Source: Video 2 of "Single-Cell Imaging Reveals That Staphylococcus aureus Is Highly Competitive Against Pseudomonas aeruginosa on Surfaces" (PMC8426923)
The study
The authors film single cells of Pseudomonas aeruginosa (PA, strain PAO1) and Staphylococcus aureus (SA; strains Cowan I, 6850 or JE2) growing into microcolonies on a solid surface, alone or mixed, and measure growth and behaviour with image analysis.

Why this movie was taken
It is the representative movie for PA mixed 1:1 with SA strain Cowan I on a TSB + 1% agarose pad at 37 °C. The frames shown are a single greyscale phase-contrast panel. PA carries constitutive GFP and SA is untagged, but no fluorescence is visible in these frames; by general knowledge, PA cells are rods and SA cells are spheres. 60x oil objective; the paper reports drift correction and cropping of its time-lapses. One image every 10 min for 6 h (37 frames). A scale bar is drawn; its length is not stated in the material available.

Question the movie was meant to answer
How do microcolonies of the two species grow on a surface when they share it, and what happens if they meet?

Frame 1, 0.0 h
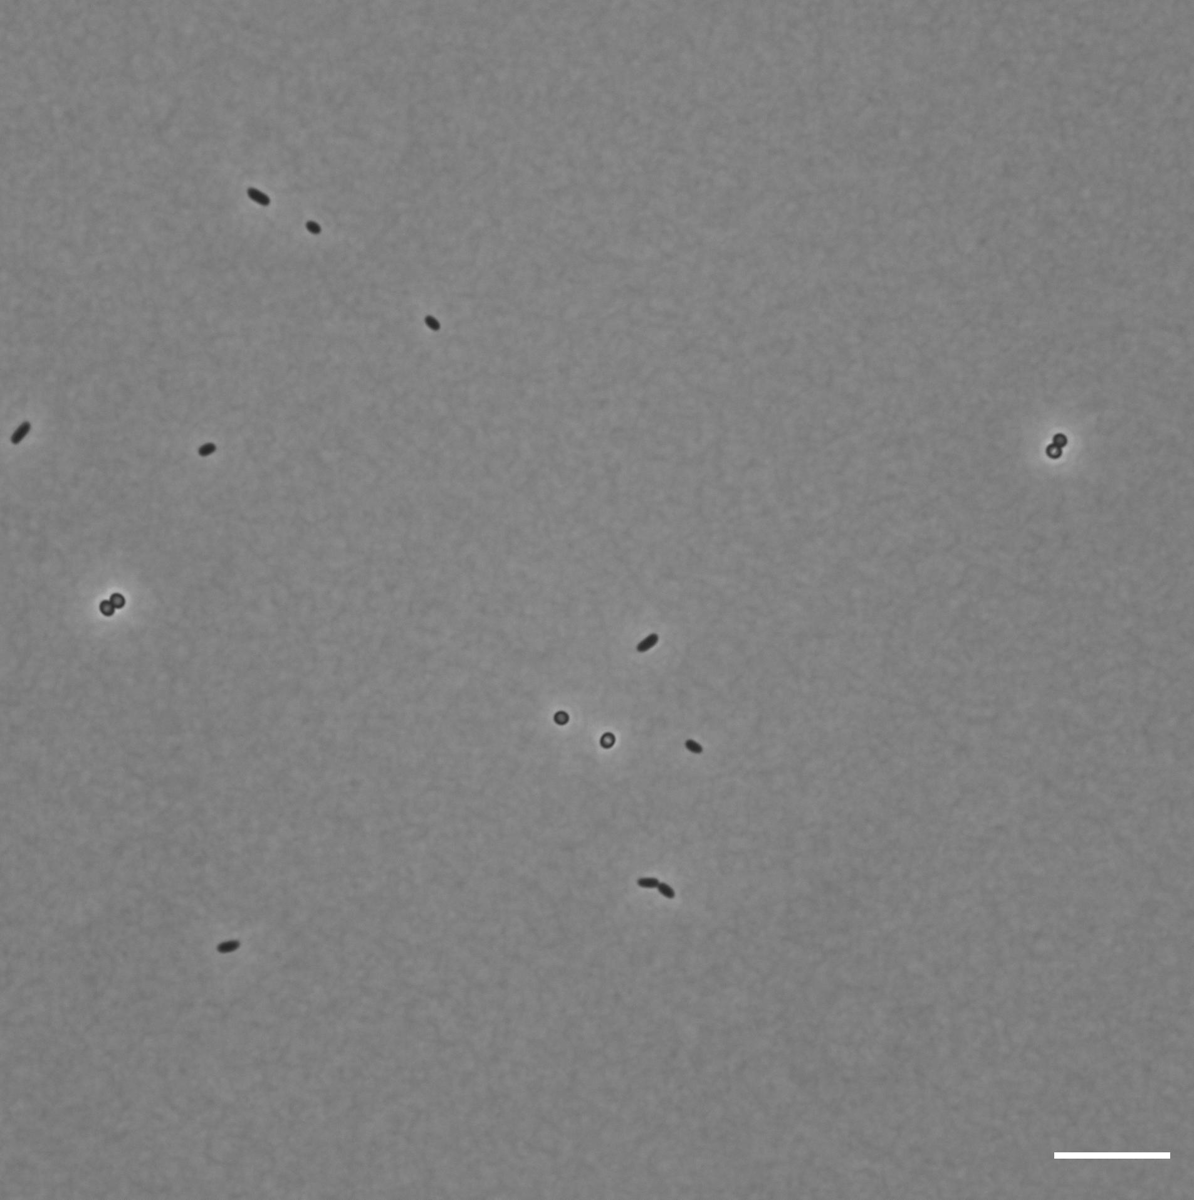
Two unrelated bacteria have been confined between agarose and glass with rich medium, so each founder cell must build its microcolony where it landed. *Pseudomonas aeruginosa*, a Gram-negative rod, elongates and divides across its middle, and on surfaces it can also crawl by extending and retracting type IV pili. *Staphylococcus aureus*, a non-motile Gram-positive coccus, divides in successive perpendicular planes, and its daughters tend to stay attached in clusters. In other co-cultures *P. aeruginosa* harms *S. aureus* with secreted quinolines such as HQNO, pyocyanin, siderophores and the staphylolytic protease LasA. The movie can test whether such effects, competition for nutrients or simple crowding shape growth when colonies are neighbours, and whether the rods move toward or into the cocci.

At the start the community is only founders: about ten dark rods, including one end-to-end pair that has probably just divided, and six ring-like cocci as two doublets and two singles. Most rods are short, as expected of cells not yet in fast growth, though one frame cannot show growth rate. The species are not touching. The two single cocci have rods only several cell lengths away, while the far doublet is isolated, giving a useful built-in contrast in distance to the competitor.

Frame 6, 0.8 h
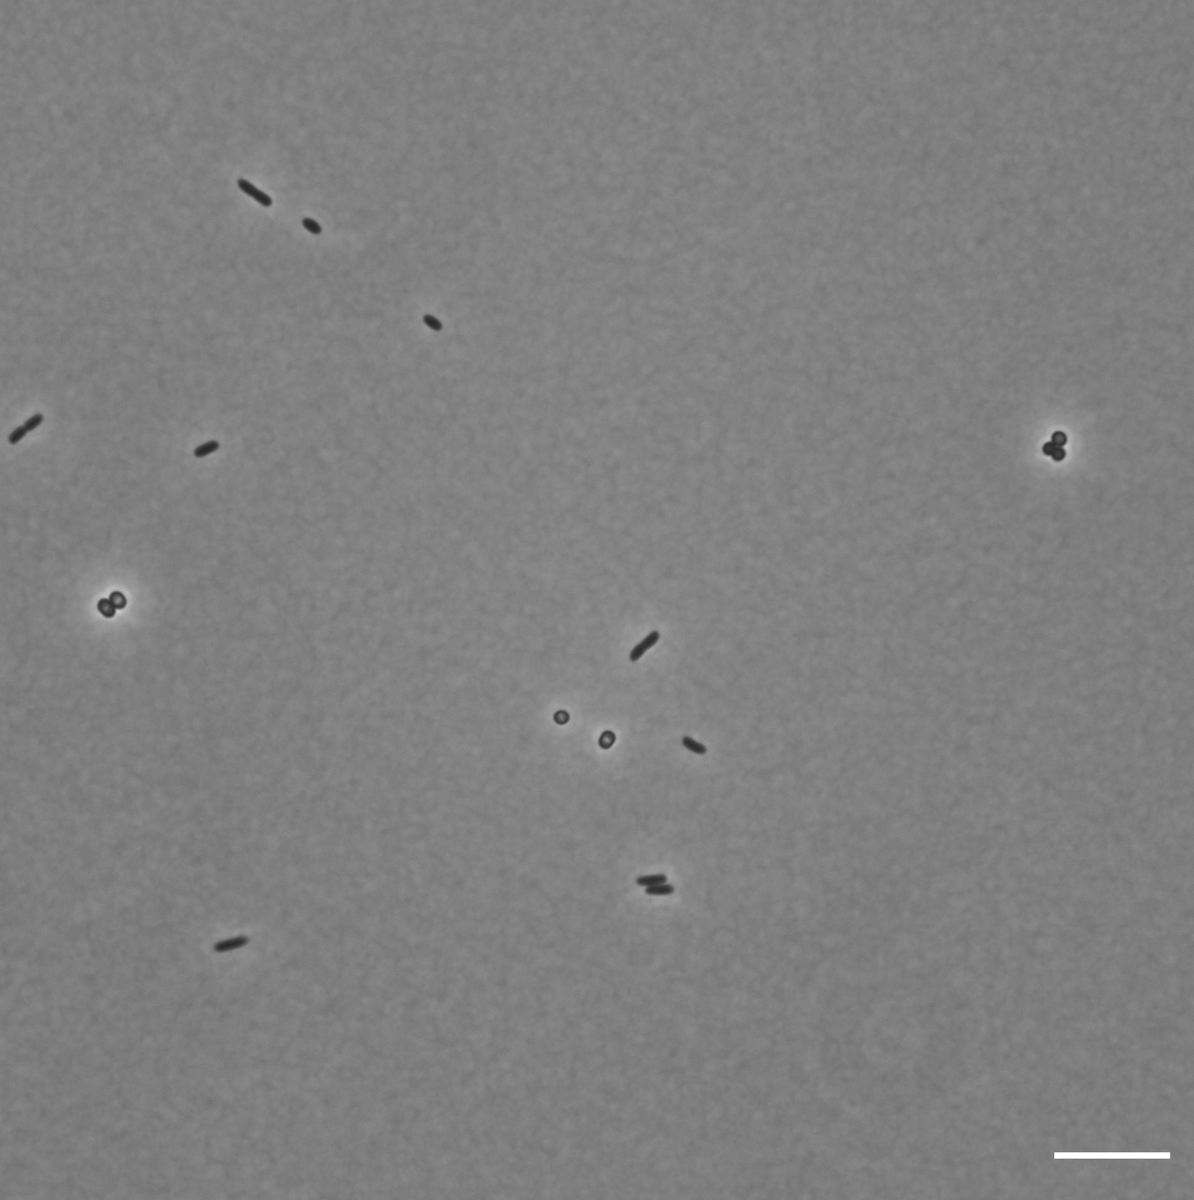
The founders are leaving lag phase, each on its own schedule. In the rods, growth is slow at first and clearer after about half an hour, probably as cells rebuild ribosomes in rich medium. The longer rods have lengthened by roughly 55–70%, and the one at the left edge now has a midcell constriction, so it is dividing or has just divided. The two shortest rods have gained only about 20–30%, perhaps because their lag is longer.

The end-to-end pair folded side by side at about 0.3 h, then both cells elongated in place. Growth, release of the shared pole and confinement under agarose could explain this, though pili may contribute. No rod has crawled toward a coccus.

The cocci are also waking unevenly: one cell of the isolated doublet has split, making a cluster of three, one in the left doublet has become oval, and one single shows little change. With so few cells, ordinary variation in lag explains this as well as distance from *P. aeruginosa* does.

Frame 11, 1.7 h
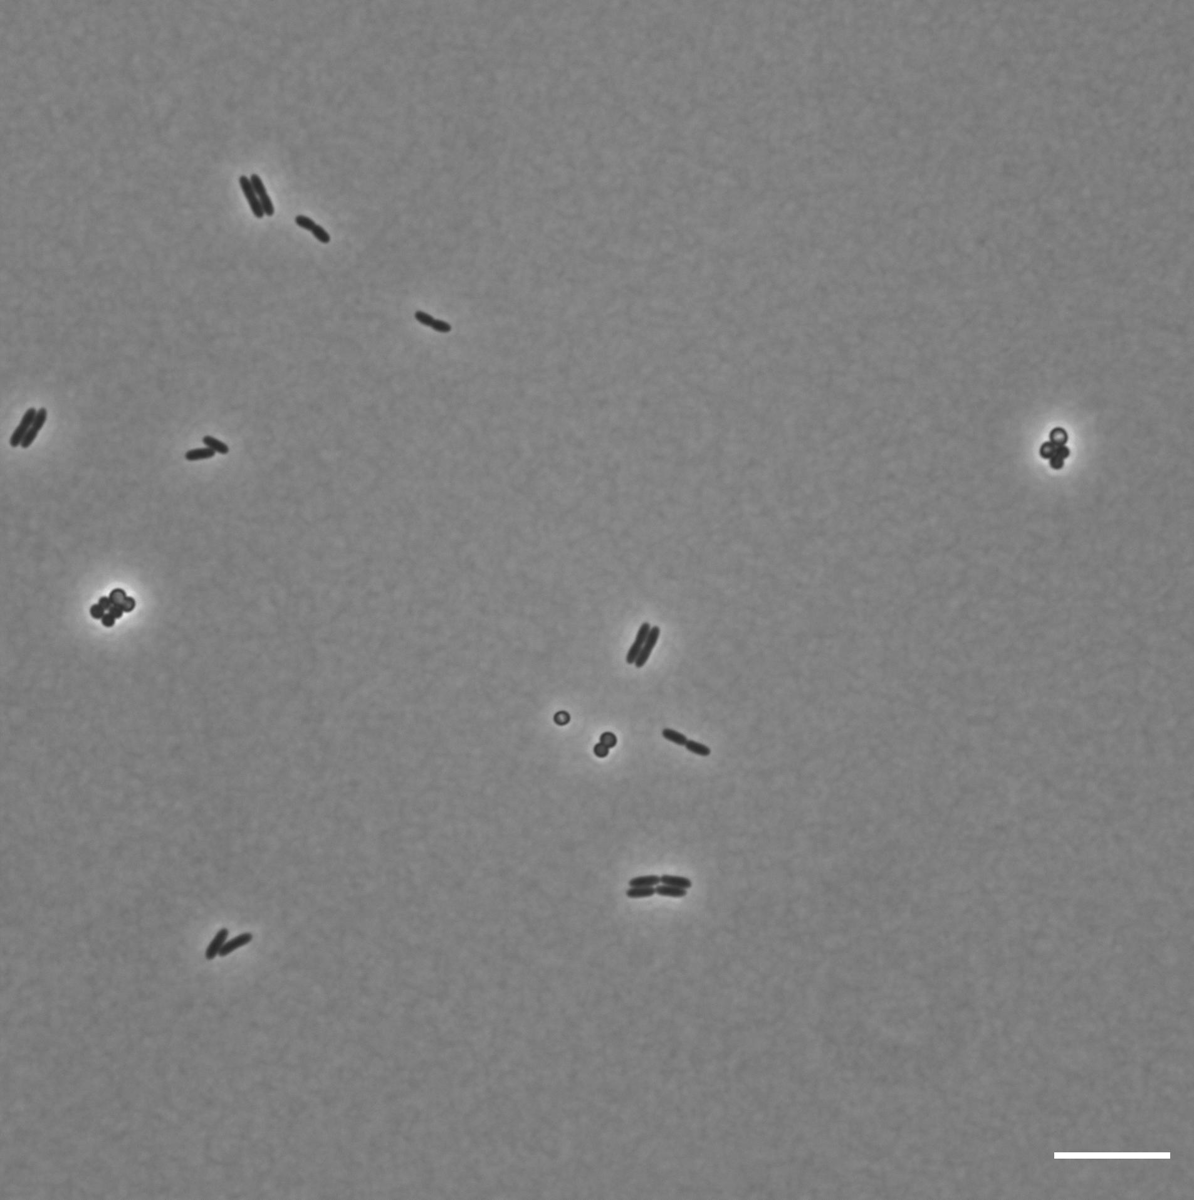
The *P. aeruginosa* rods are now in steady growth, with cell length per lineage roughly doubling over these 50 min. Even the shortest founders have nearly doubled and are pinching at midcell, which supports small starting size or late lag rather than poor health.

A reproducible step follows division. In five lineages the two daughters hinge at the new poles and swing side by side, some within about 10 min, while the lower left pair is still a V. Such repetition ties the folding to septum splitting, probably with adhesion or pili pulling the cells round. The earlier folded pair has instead made two parallel two-cell files, each cell perhaps held straight by its neighbour.

*S. aureus* grows by compact clusters: the left doublet now has about six cells and the isolated cluster about five. One central single has split, and the other is only slightly enlarged. The cluster nearer rods is not lagging, so no inhibition by *P. aeruginosa* is evident, and no rod has approached a coccus.

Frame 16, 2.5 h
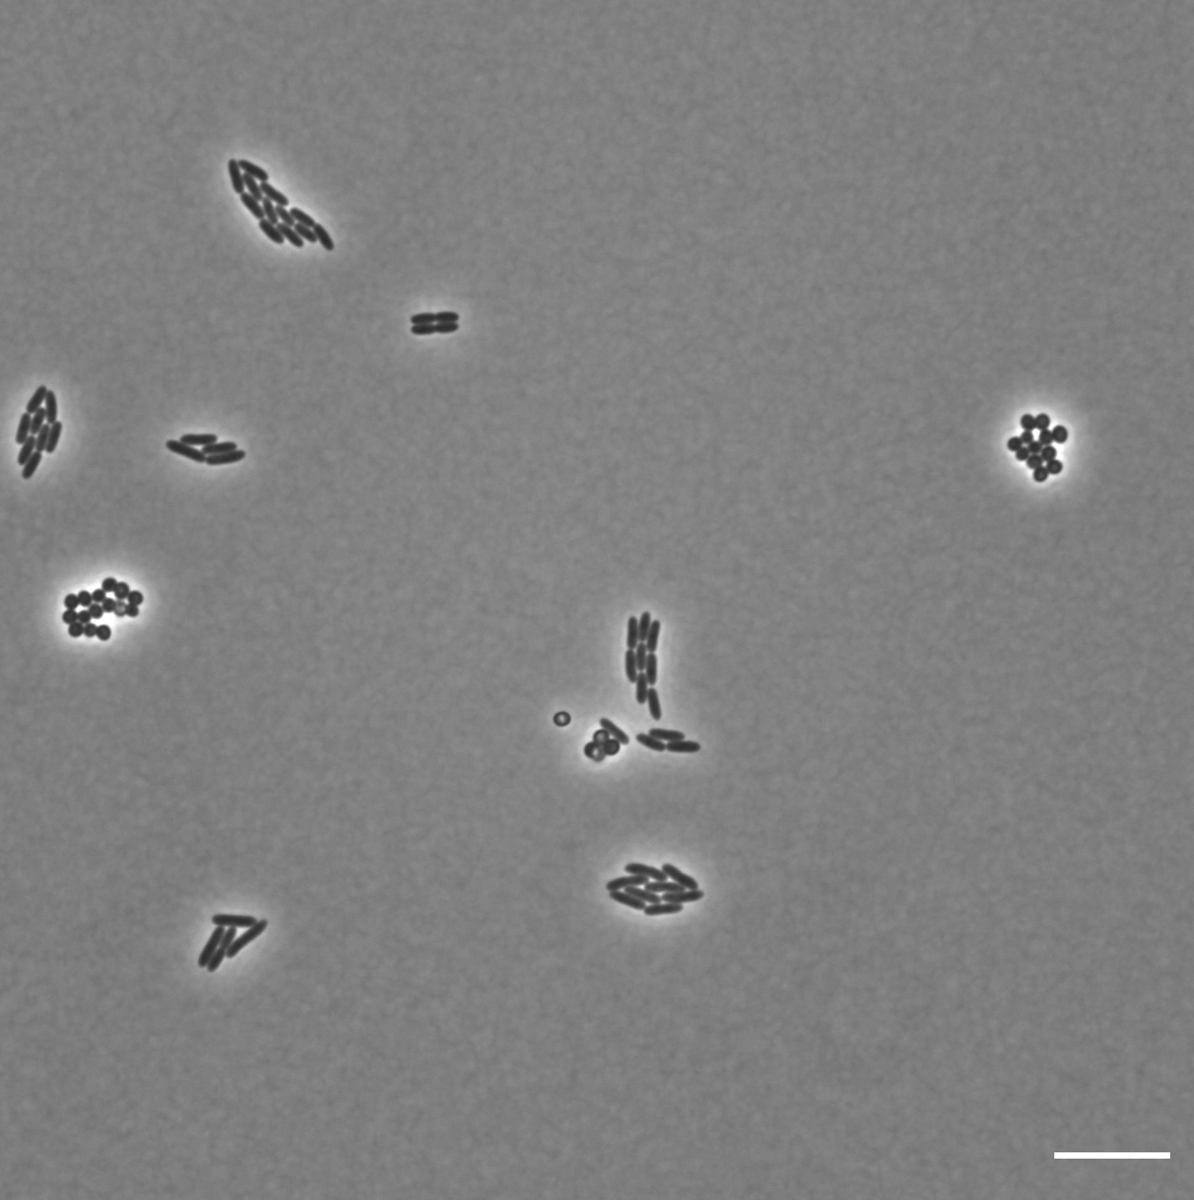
Both species are now in rapid growth, and the first contact between them has just occurred. *P. aeruginosa* is building flat, mostly aligned rafts: the colony above the central cocci has gone from two cells to eight, and two founder lineages have merged by growth and repositioning into one raft of about twelve.

Beside the central cocci, four rods still lay in two files at 2.3 h; ten minutes later only three remain together, and one lies against the coccus cluster. Its shift of more than a cell length is too large for elongation alone. Type IV pilus-driven crawling is likely, although recoil from a buckling file could contribute. In other work, *P. aeruginosa* moves toward *S. aureus* secretions (PMC6910820), but one event cannot establish attraction.

The left and isolated *S. aureus* clusters have each grown about 2.5-fold, again showing no distance-dependent inhibition. The left cluster holds bright, probably raised cells at 2.0–2.3 h and then spreads into a nearly single layer by 2.5 h, so cocci pressed upward by division seem to drop back into free space beside the cluster. The contacted cluster has about four or five cells and was already dividing before the rod arrived, while its single neighbour remains undivided, perhaps in a long lag or damaged.

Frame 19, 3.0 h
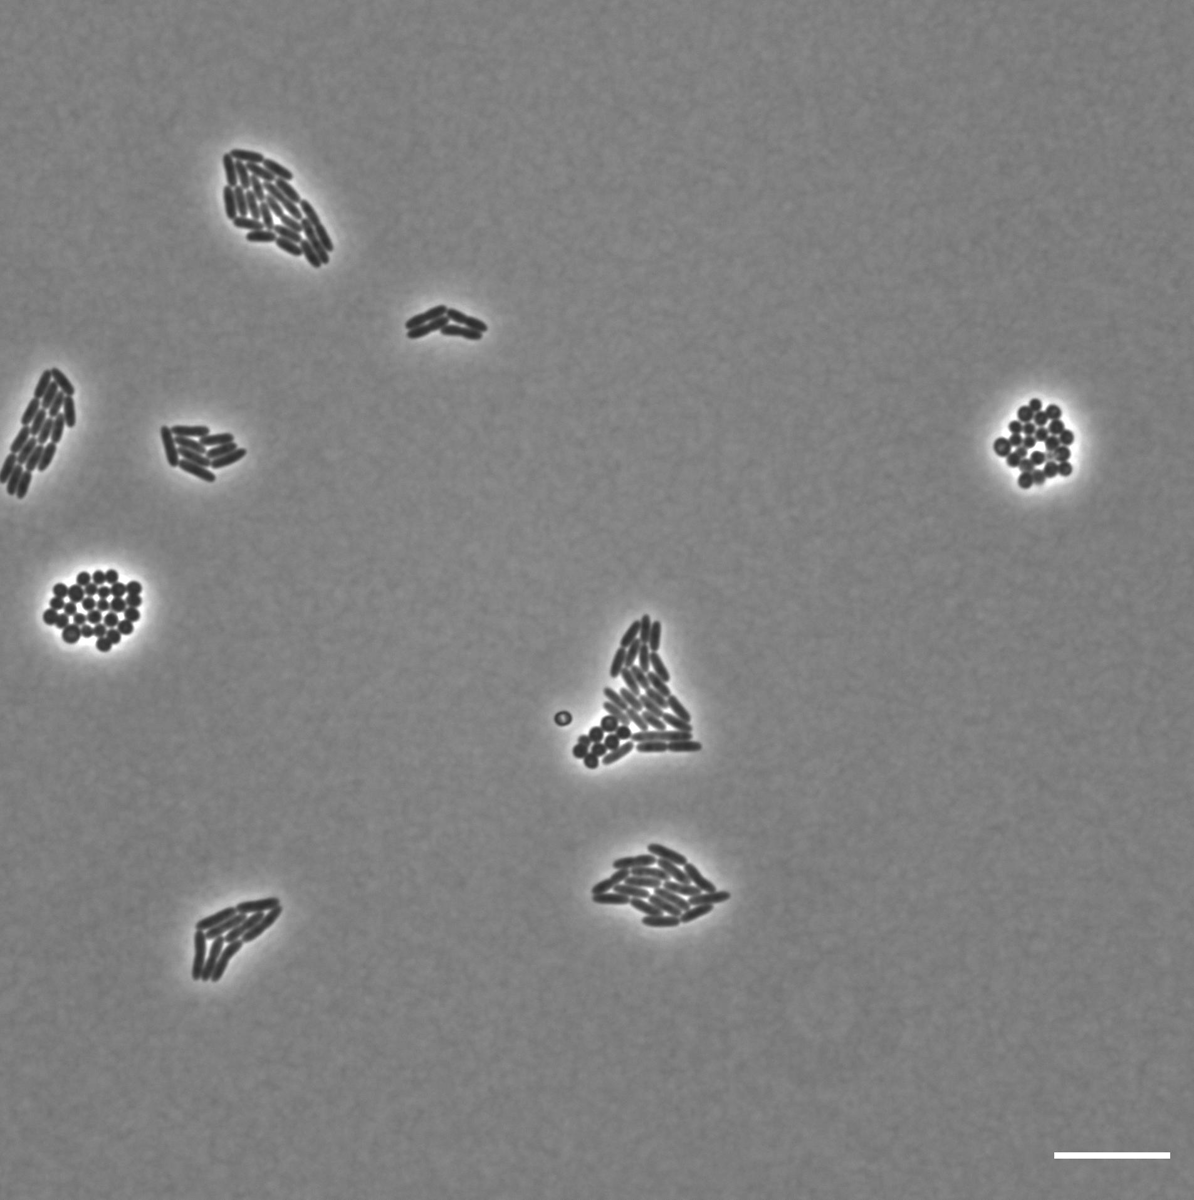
*P. aeruginosa* has turned its single contact with *S. aureus* into a broad front, yet the touched cocci keep dividing. By 2.7 h rods bridge the short gap between the raft above the cocci and the rods beside them; by 3.0 h they form one triangular colony, with a rod also flanking the cocci's far side. The combined group roughly doubled, so growth explains much of the merger, while the quick lateral rearrangement suggests pili may have helped.

The contacted cluster goes from about five cells to nine or ten, close to the near-doubling of the left and isolated clusters. Contact has therefore not stopped *S. aureus* division so far, although secreted toxins might need longer to accumulate. Much of the left cluster's increase falls after 2.7 h, suggesting its cells are still partly synchronized.

Away from *S. aureus*, the two parallel rod files lengthen and then bend at their division sites into a chevron, consistent with buckling or hinging. The single coccus remains undivided.

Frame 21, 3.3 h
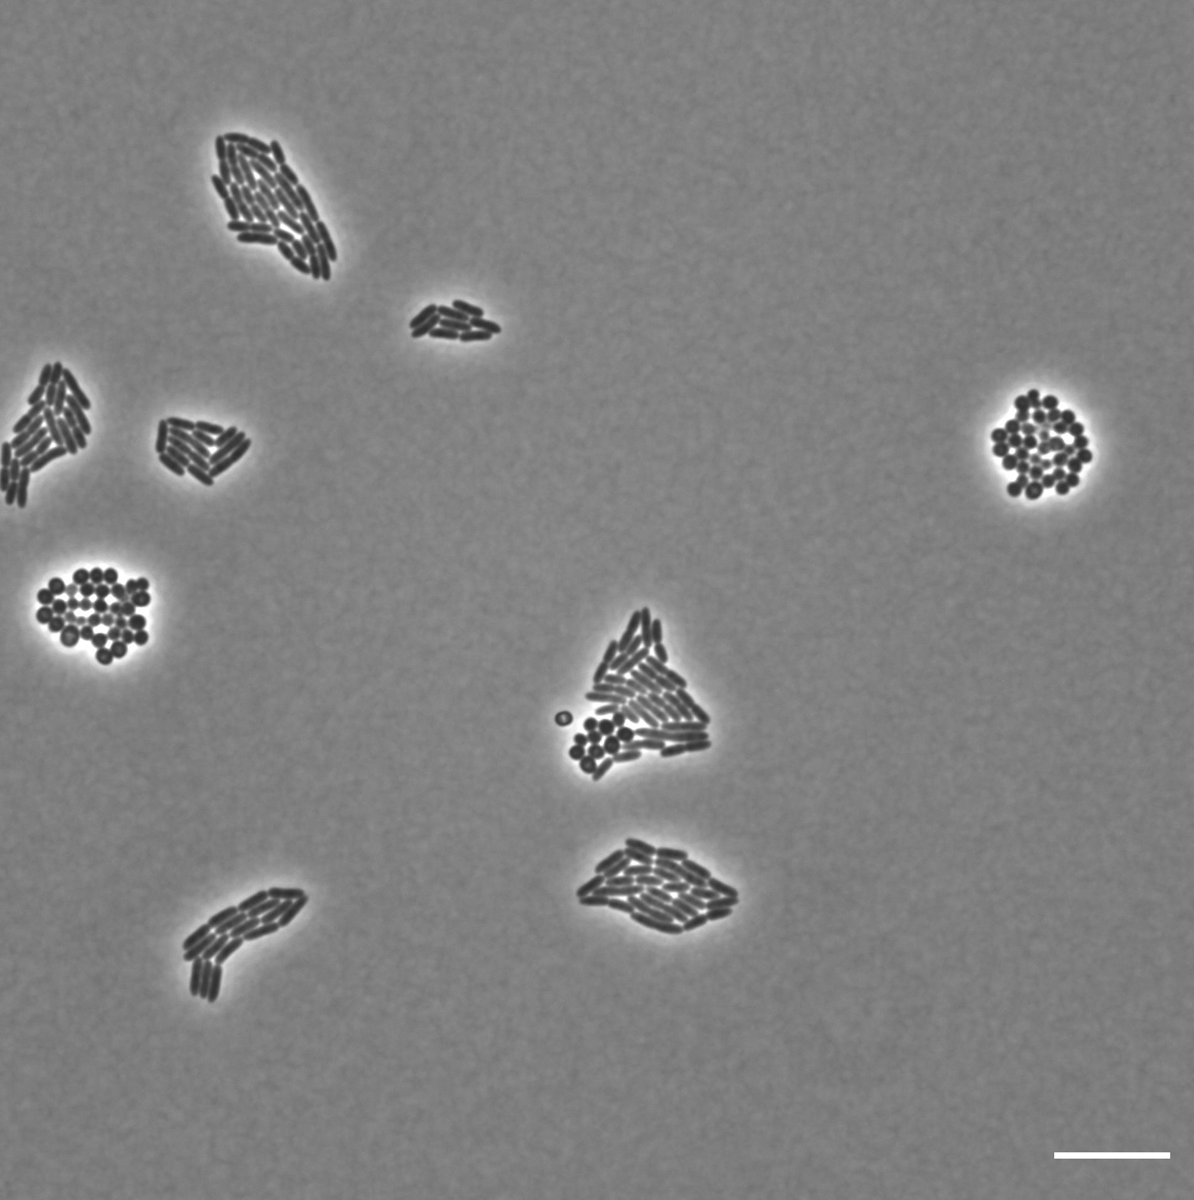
*P. aeruginosa* is now partly enclosing the contacted *S. aureus* through growth in place. The rod flanking the cocci lengthens by 3.2 h and has divided by 3.3 h, its daughters bending around the cluster's edge while the main raft widens on the other side. No crawling is needed to explain this step. The enclosed cluster still gains cells, from nine or ten to roughly twelve, so neither contact nor confinement has stopped division. The isolated cluster appears to have grown somewhat faster, but counts this small over 20 min do not show inhibition.

Away from the cocci, growth stress is reshaping the rafts. The straight files at the left edge buckle by 3.2 h into a broader, multi-directional patch. In the small four-cell colony, divisions give about eight cells; one daughter juts out at 3.2 h, then lies back alongside its neighbours by 3.3 h, matching the earlier hinge-and-fold step.

Paler cells inside the two larger *S. aureus* clusters may be leaving the focal plane as crowding rises, though overlapping phase halos could contribute. The single coccus remains undivided.

